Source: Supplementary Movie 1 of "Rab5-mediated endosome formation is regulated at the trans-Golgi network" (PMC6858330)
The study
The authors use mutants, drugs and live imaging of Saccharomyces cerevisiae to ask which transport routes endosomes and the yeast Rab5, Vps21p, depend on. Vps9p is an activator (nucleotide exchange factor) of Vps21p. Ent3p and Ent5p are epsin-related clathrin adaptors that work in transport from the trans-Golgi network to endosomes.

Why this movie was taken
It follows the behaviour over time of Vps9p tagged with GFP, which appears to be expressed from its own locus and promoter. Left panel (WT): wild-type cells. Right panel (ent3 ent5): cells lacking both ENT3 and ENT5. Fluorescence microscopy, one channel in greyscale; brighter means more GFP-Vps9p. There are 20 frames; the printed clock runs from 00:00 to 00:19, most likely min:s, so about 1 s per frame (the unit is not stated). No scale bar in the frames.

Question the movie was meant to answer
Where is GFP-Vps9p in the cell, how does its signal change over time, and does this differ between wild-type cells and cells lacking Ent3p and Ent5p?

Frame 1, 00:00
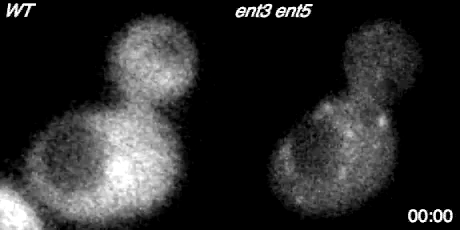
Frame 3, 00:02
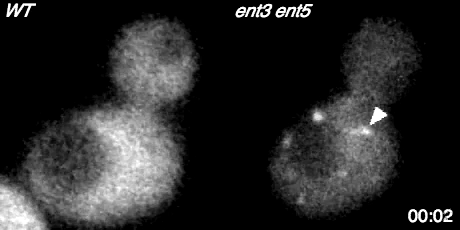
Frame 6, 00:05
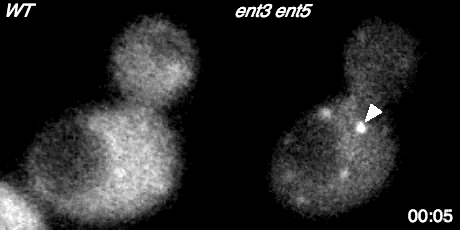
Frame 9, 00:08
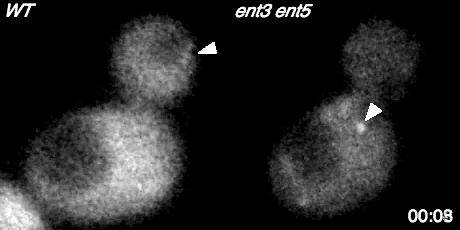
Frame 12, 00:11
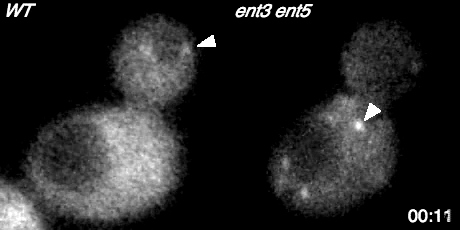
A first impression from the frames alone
Vps9p is on more and brighter puncta without Ent3p/Ent5p, over a dimmer cytosol. Seen: in every frame the ent3 ent5 cell has a dimmer diffuse pool and usually several sharp puncta, while the wild-type cell is bright and diffuse with one weak bud site. Known: Ent3p/Ent5p act in TGN-to-endosome clathrin transport, and Vps9p binds ubiquitin. Inference: losing the adaptors may hold Vps9p on a donor membrane, probably the TGN, or on membranes with unsorted ubiquitinated cargo, so that the soluble pool falls. Lower expression, different display scaling, or puncta hidden by the brighter wild-type cytosol could explain part of it. A punctum as strong as the mutant's marked one should still show in wild type if scaling is shared.

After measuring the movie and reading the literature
Rab5 activator clusters when two adaptors are missing
In one filmed yeast mother cell lacking the adaptors Ent3p and Ent5p, the Rab5 activator Vps9p sits on more and brighter dots than in the one normal mother cell beside it, as the authors report for many cells; the dimmer background of this cell is too large a difference to come from protein gathering on the visible dots.

What cannot be tested comes first. The movie has one mother-bud pair per genotype, no organelle marker and no raw intensities, and the paper has no other movie. The cause of the dots and of the dim cytosol is untested here.

Vps9p switches on the yeast Rab5, Vps21p. The first reader saw more and brighter Vps9p dots over a dimmer cytosol without Ent3p and Ent5p, and proposed that Vps9p held on a donor membrane drains the soluble pool.

The picture holds, with one limit. At a threshold giving no false hits on inverted images, the mutant pair shows 5.45 dots per frame and the wild type 1.55. The mutant is higher in 19 of 20 frames, but all the excess is in the mother (4.8 against 0.55); the buds do not differ (0.70 against 0.90). At low thresholds the count reverses through grain in the larger, brighter wild-type cell. Artificial dots as strong as the mutant's marked one were recovered about 98% of the time in the wild-type cell; weak ones mostly were not, so the wild-type count is a lower bound.

The proposed link to the dim cytosol fails. Mutant cytosol is about half as bright, but detected dots hold only about 3% of the signal, or 4-9% counted generously. The whole-cell signal with dots included is itself about 40% lower. Expression, focus or display differences are likelier; that is inference.

The dots are the paper's own result. It cites this movie for more puncta and longer residence, and plots counts, lifetimes and a shift from Hse1p endosomes to Sec7p TGN. So retention at the TGN is the authors' conclusion, drawn from other cells, though many dots remain unassigned. The ubiquitin alternative was not tested in ent3 ent5; the CUE deletion was examined in wild-type and arf1 backgrounds.

By eye, the cells and arrowhead times match Supplementary Fig. 7d,e, not Fig. 4d,e. The movie most likely shows Vps9p under the ZWF1 promoter, about 2.7 times native level, although the text cites it beside native-promoter panels. The blots showing similar Vps9p in both genotypes are for native-promoter strains; I found none for this pair. Published stills of other cells show no obvious two-fold dimmer mutant cytosol, with unknown scaling.

The nearest later paper that I opened repeats the transport model. Nothing biological is left as new beyond an unexplained dim cell. A blot of the ZWF1-promoter mutant and matched imaging of many cells would settle it.

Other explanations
Panels differ in exposure or scaling (about 35% as a contributor to the dim pool): untestable without raw data. Noise at equal brightness is close below 90 grey levels but higher in the mutant above that, where puncta add to it; inconclusive after video compression.
WT puncta hidden by bright cytosol (under 10% as sole cause): injection recovers mutant-strength spots, but not weak ones, so the WT count is a lower bound.
Lower Vps9p in this mutant cell or strain (about 40% as a contributor): no blot comparing WT and ent3 ent5 for the ZWF1-promoter construct was found.
Soluble pool depleted onto the dots (about 5%): fails the mass balance and the lower whole-cell total.
Vps9p held on ubiquitinated cargo through its CUE domain (about 15%): untested in ent3 ent5; the paper removes CUE in WT and arf1 cells and scores Vps21p and alpha-factor.

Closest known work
PMC6858330 (source, opened; nearest): same puncta result and TGN-retention mechanism, with cell counts. Left over: only the dim cytosol of one cell pair, unexplained and probably not biological redistribution.
PMC10361720 (same group, eLife 2023; searched and part of the Discussion opened): restates Vps9p transport from TGN by Ent3p/5p, suggests the Tlg2p sub-compartment as the site; no new Vps9p data in the passages read.
PMC6656748 (fission yeast Ent3/GGA trafficking; abstract only, not opened): related adaptors, other cargo and organism.
PMC8008256 (Atg27p depends on Ent3p/5p; abstract only, not opened): same adaptors, other protein.

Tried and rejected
Low thresholds (DoG>15, >=18) gave more hits in WT; rejected because the stricter ones pass the inverted-image control (0 false hits) and the injection test. Bud comparison: no puncta excess, so the claim was narrowed to the mother. Noise-versus-mean test for gain: inconclusive. Bleaching as cause of the dim pool: rejected, present at frame 1. Repeated frames: none. Generous mass balance: raises the punctate share, still far too small.

